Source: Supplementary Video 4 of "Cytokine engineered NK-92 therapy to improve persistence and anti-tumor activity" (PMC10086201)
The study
The authors engineer NK-92, a human natural killer cell line that normally needs added IL-2, to carry IL-2 tethered to its own surface ("MBP NK" cells), and compare these with parental NK-92 cells in culture and in mice.

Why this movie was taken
It is one of six movies (Videos 1-6) of NK cells confined with K562 human leukaemia cells in small PDMS microwells, imaged live by confocal microscopy in medium without added IL-2. NK cells are stained with CellTracker blue and K562 cells with calcein AM (green, live-cell dye). Ethidium homodimer 1 (red) in the medium marks dead cells. The MBP construct also carries mCherry, so red need not come only from the death dye. Grey is transmitted light. The view shows one whole central well and parts of its neighbours; at the start the central well holds two blue cells and one green cell. The caption does not name the condition; from file order and cell numbers it is probably MBP NK cells at a 2:1 NK-to-K562 ratio, but this is unsure. No clock or scale bar is visible in the frames supplied; frame interval is not stated.

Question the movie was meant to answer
What happens to the NK cells and K562 cells sharing a well, and when, if at all, do cells die?

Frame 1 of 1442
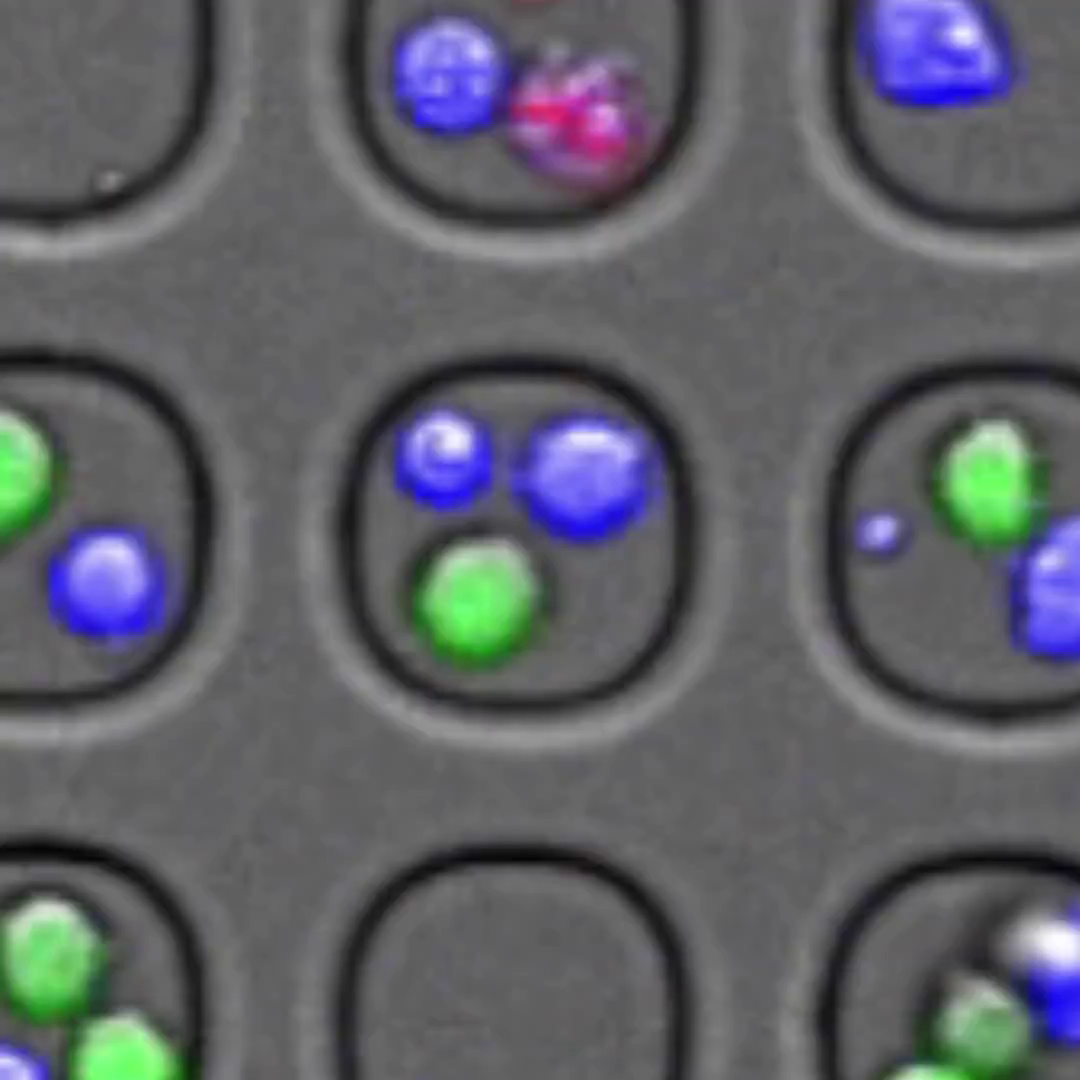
Each microwell confines NK-92 killers with K562 targets, so they can meet repeatedly without escaping. K562 cells carry almost no MHC class I and display ligands for activating NK receptors, which makes them classic NK targets. From other work, an NK cell that recognises one forms a tight synapse, moves its lytic granules to the contact and releases perforin and granzymes. The target then dies by lysis or apoptosis, losing calcein as its membrane fails and admitting ethidium to its DNA. NK-92 cells also need IL-2 signalling to survive and stay cytotoxic; none is added here, so the movie tests both killing and NK persistence, with membrane-tethered IL-2 the probable support.

In the central well, all three cells appear alive and not yet engaged. The K562 cell is round and retains calcein, showing active esterases and an intact membrane. Both CellTracker-labelled NK cells are rounded and separated from it by narrow gaps, with no flattened synapse. The smaller NK cell has a bright internal spot, perhaps a vacuole or early stress. Neither NK cell shows obvious mCherry or ethidium. In the well above, a ragged, blebbed cell carrying red-channel signal and some CellTracker is probably a dead NK cell, so some death predates the recording.

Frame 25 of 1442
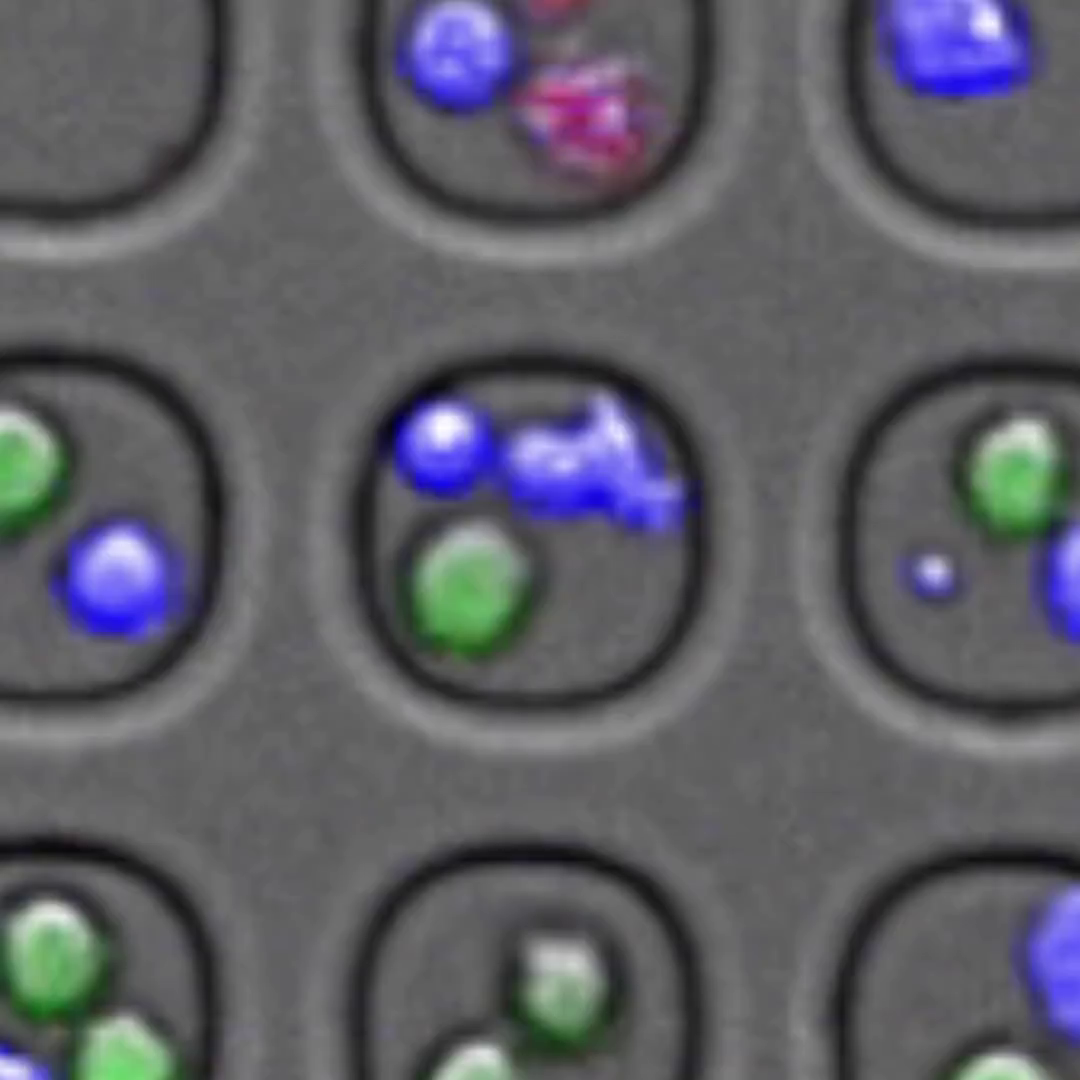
The larger NK cell has switched from resting and round to actively changing shape, probably through actin-driven protrusion as it explores the well. Its body is now elongated and lobed, with irregular extensions reaching the wall on the side away from the K562 cell, while its other end lies against or very near the smaller NK cell. This looks like searching rather than attack, since no synapse with the target has formed. Early blebbing is an alternative, but the cell keeps its CellTracker and shows no clear ethidium signal.

The smaller NK cell stays round and its internal spot now looks like a smooth bright cap, so my suggestion of a vacuole or stress is weakened.

The K562 cell remains whole and ethidium-negative. Its calcein has dimmed, but so has calcein in K562 cells of neighbouring wells, which points to bleaching, dye loss or altered imaging rather than a lytic hit. K562 cells now visible in the well below probably shifted into view.

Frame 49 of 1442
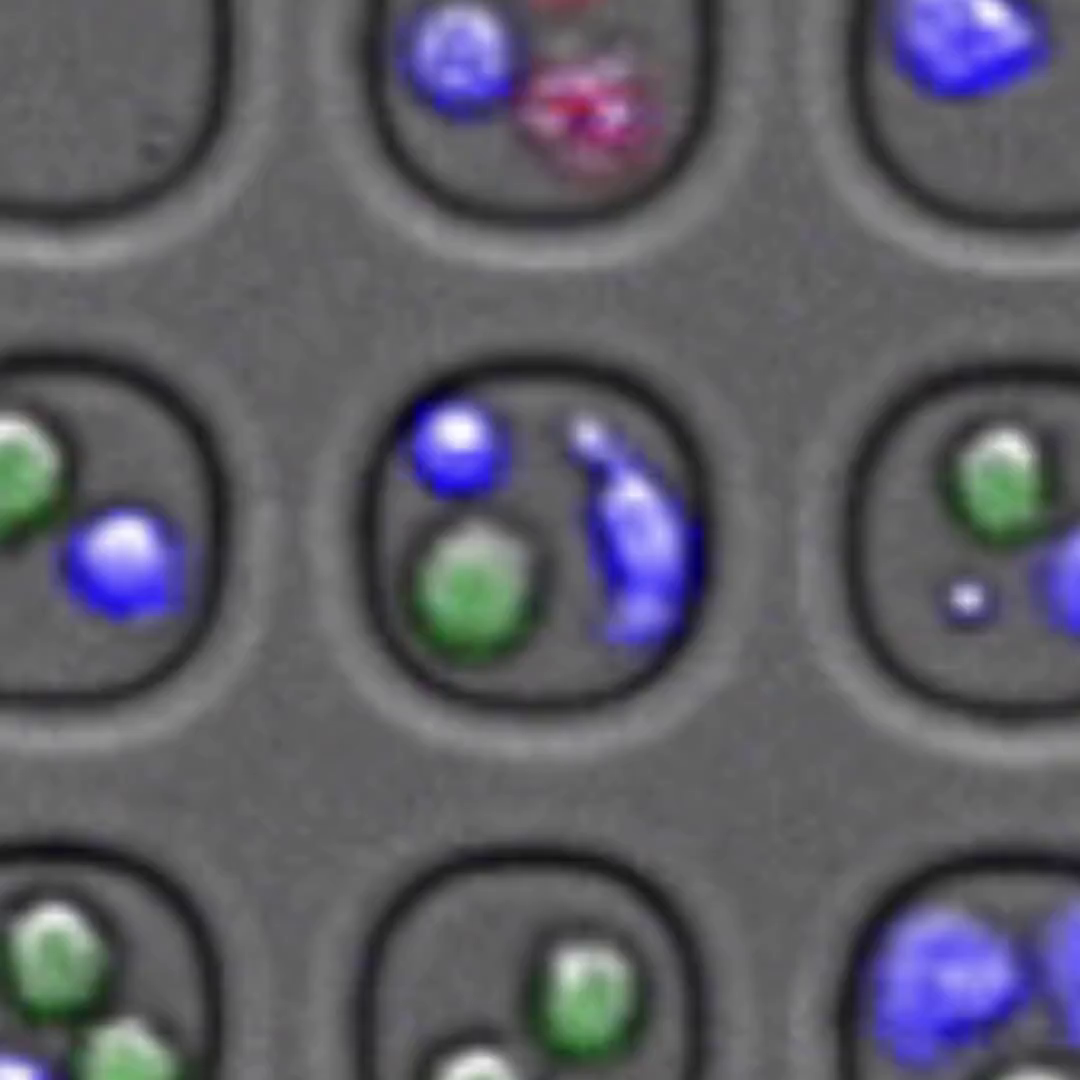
The larger NK cell is now crawling, consistent with my reading of its earlier extensions as exploration and making early death blebbing less likely. It has drawn away from the smaller NK cell and slid along the far wall, with a broad body ahead and a thin, knobbed tail pointing back over ground it has left. This resembles the amoeboid polarity of migrating lymphocytes, in which actin pushes the front and myosin II contracts the rear into a uropod. The wall probably guides it, as it has moved alongside the K562 cell without touching it.

The smaller NK cell stays round close to the K562 cell, but no flattened synapse is evident. The K562 cell stays intact and ethidium-negative. Its slight further calcein dimming is shared by several neighbouring targets, so it does not indicate a hit.

NK cells in adjacent wells also shift or reshape, so motility is not unique to this cell. Similar bright caps on both cell types suggest that the smaller NK cell's "spot" is light refraction, not an internal structure.

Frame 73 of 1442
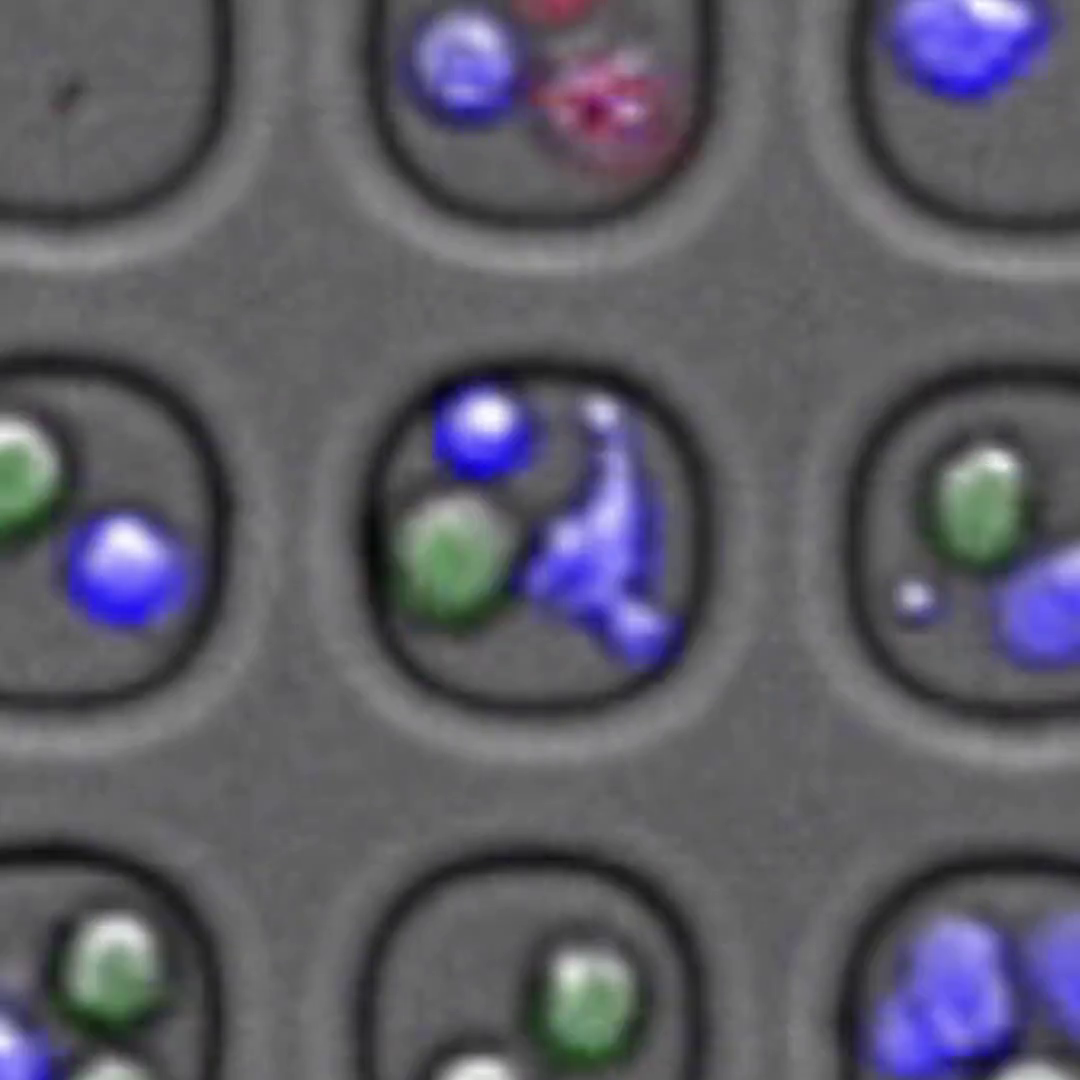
The larger NK cell has turned from following the wall to probing the K562 cell, sending a broad lobe across the well until its tip lies at or just short of the target's edge. Actin assembly probably drives this lobe, which could let adhesion and activating receptors sample the target. There is still no broad, flattened interface, so this is at most first contact.

A second lobe stays on the wall, and the thin tail has lengthened with its knob almost in place, perhaps because it is anchored. The cell is therefore branching in several directions, and my simple front-and-uropod reading now looks too neat.

The K562 cell has shifted toward the opposite wall and the still-round smaller NK cell; a push is possible, but the smaller NK cell has moved too. The target stays whole and ethidium-negative, with no sign of a lytic hit. In the well beside it, another NK cell has also moved in against or very near its target.

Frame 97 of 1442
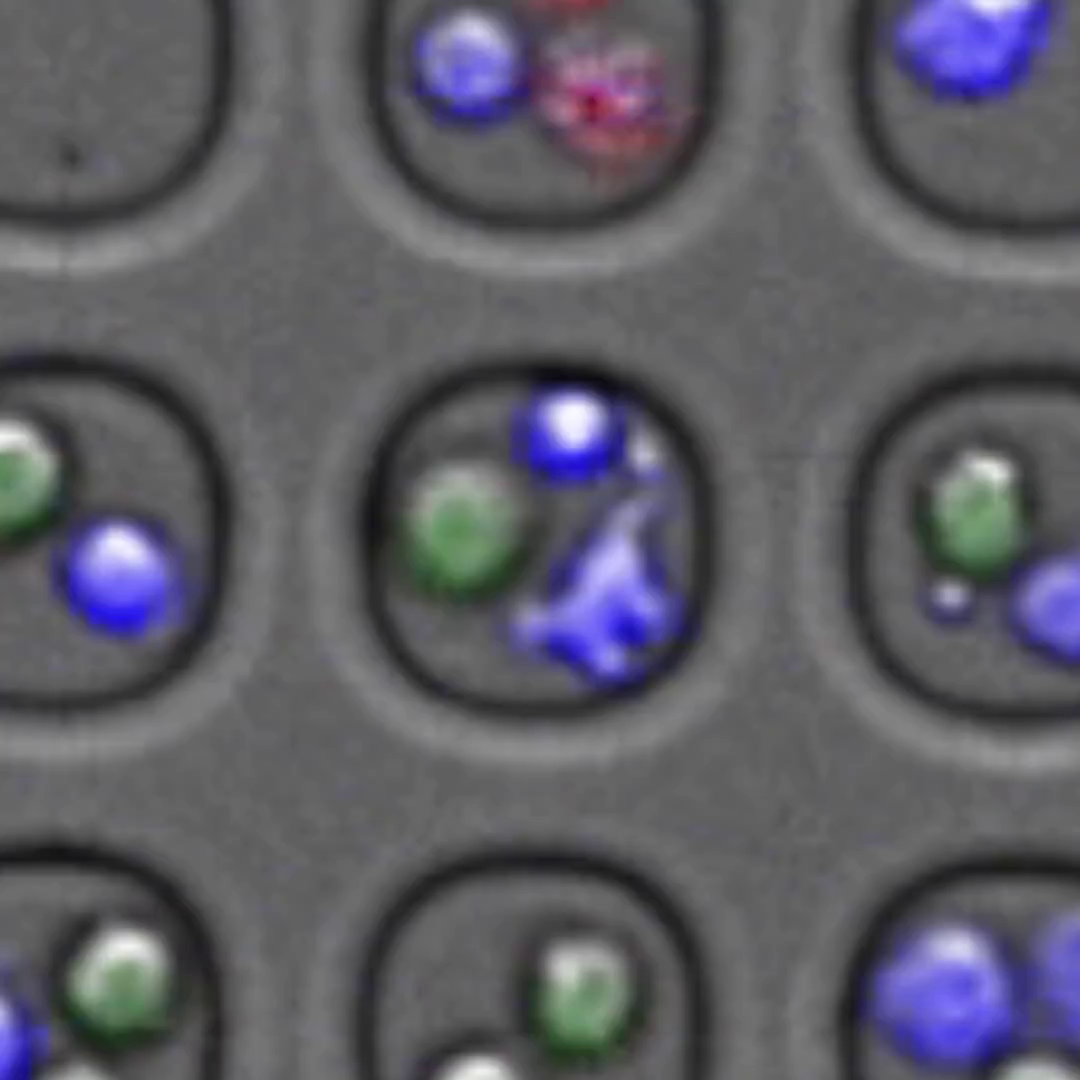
The larger NK cell has broken off its probe of the K562 cell and is exploring elsewhere, so the approach at the last note was a near miss or a brief touch that never matured into a synapse. The lobe aimed at the target is gone, and the body has moved along the wall with several short new protrusions, one reaching into open space beside the target. Actin is probably building new fronts as older ones retract.

Its tail has thinned to a faint strand and the terminal knob has shifted, so any anchor there is not fixed. The smaller NK cell, still round, has left the K562 cell's side and now sits against or near that knob; the tail might be pulling it, but drift or rolling would look the same.

The K562 cell remains round, calcein-positive and ethidium-negative, with no sign of a lytic hit. Next door, the NK cell near its target has drawn back slightly, also without visible killing.

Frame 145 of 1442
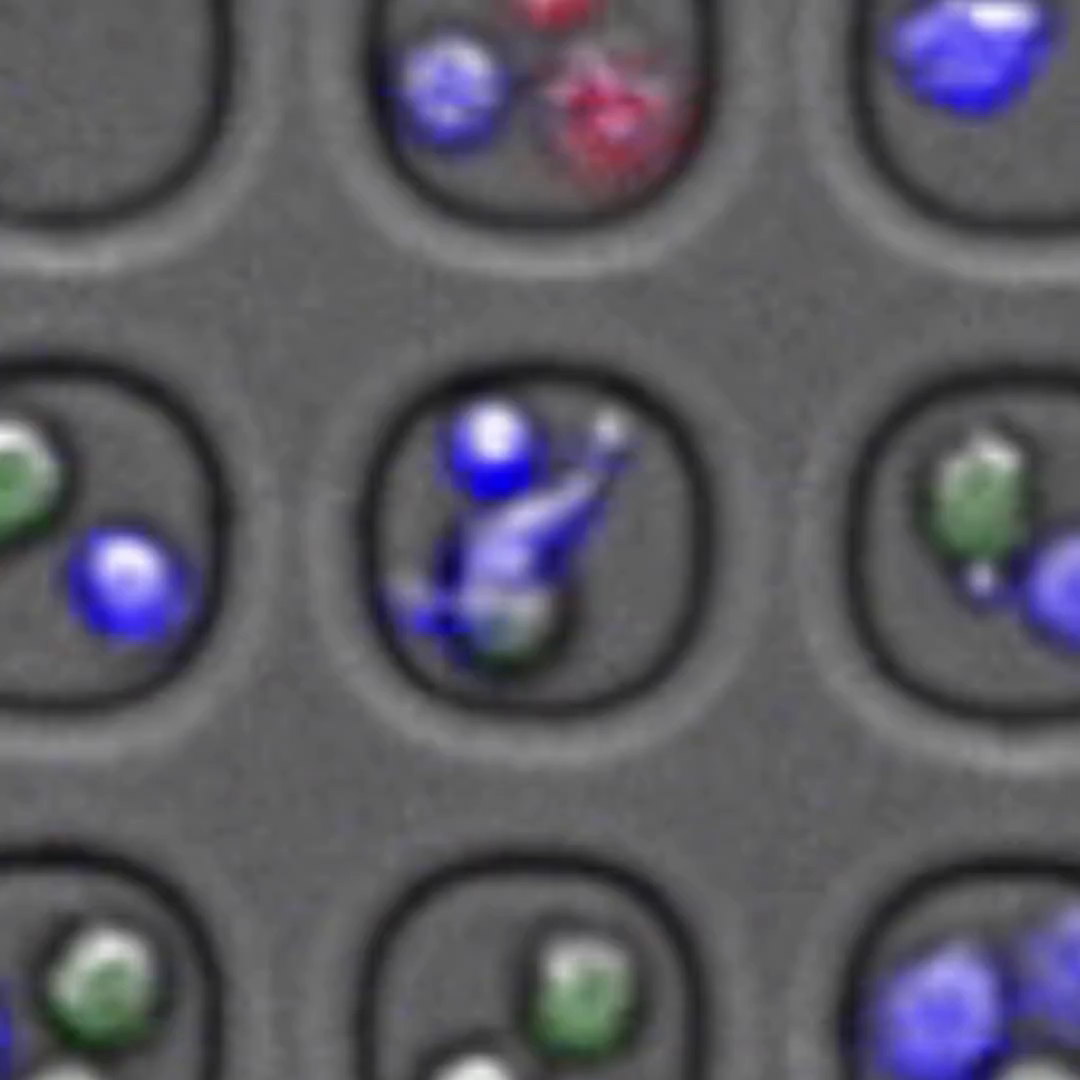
The larger NK cell has now engaged the K562 cell, so the withdrawal in my last note was only a pause. It first spread a lobe along the target's edge, forming a broad, moulded contact, and then shifted its body over and around the target, with an arm reaching the wall beyond. Adhesion, probably through LFA-1, and actin-driven spreading could build such an interface. This is the first good candidate for a lytic synapse, though granules are not labelled.

The K562 cell's visible calcein had dropped to about a third by the time the broad contact was seen and is now almost gone, while K562 cells in neighbouring wells hold steady. Perforin pores could leak the dye. An NK cell that covers the target and moves it out of the thin confocal slice would look the same, and cells in other microwell studies do move out of focus (PMC2980494). The target's exposed body looks smaller, but it is partly hidden. With no ethidium signal, a lytic hit is possible and not established.

The NK cell's knobbed tail persists and has thickened again. The smaller NK cell stays round, touching or close to its partner rather than the target.

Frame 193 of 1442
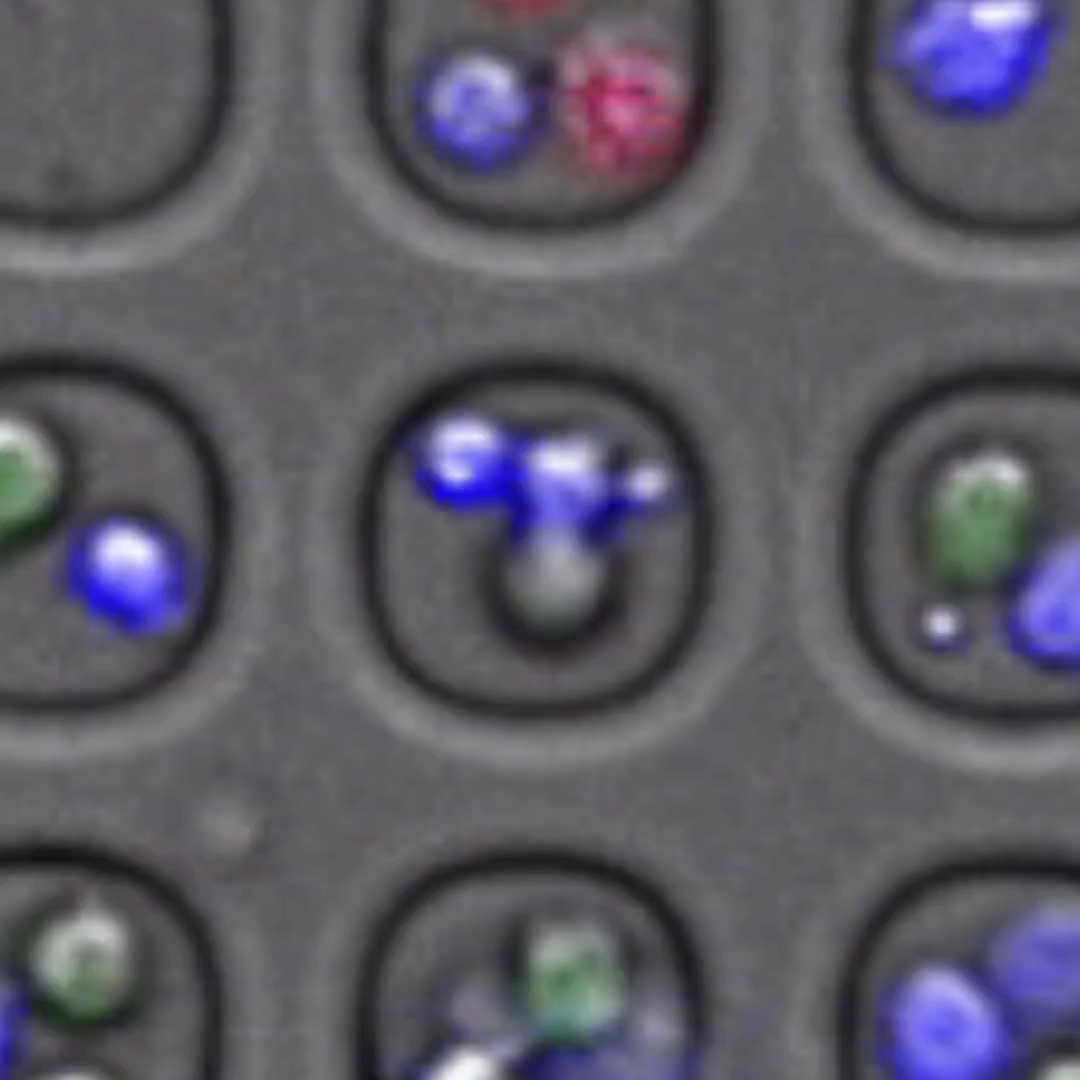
The larger NK cell is still holding the K562 cell and probably towing it. It first stretched over the target and hid it, then shortened back toward the smaller NK cell, and the re-exposed target now lies farther from its old place and closer to the NK pair. Actomyosin contraction with adhesion still in place would do this.

The target has almost no visible calcein even where it is uncovered, so hiding alone cannot explain the loss, and general bleaching is unlikely because K562 cells in neighbouring wells keep theirs. Perforin pores could have let the small dye escape. But the target now looks smooth, blurred and heavily dark-rimmed beside crisper targets elsewhere, so the NK cell may instead have lifted it out of the confocal plane. I favour neither yet. The absence of ethidium fits an intact membrane but would also follow from poor focus.

The larger NK cell remains against one side of the target. Both NK cells keep CellTracker and lack clear red signal. In the well below, a blurred CellTracker-labelled cell surrounds or passes above a target that still holds calcein.

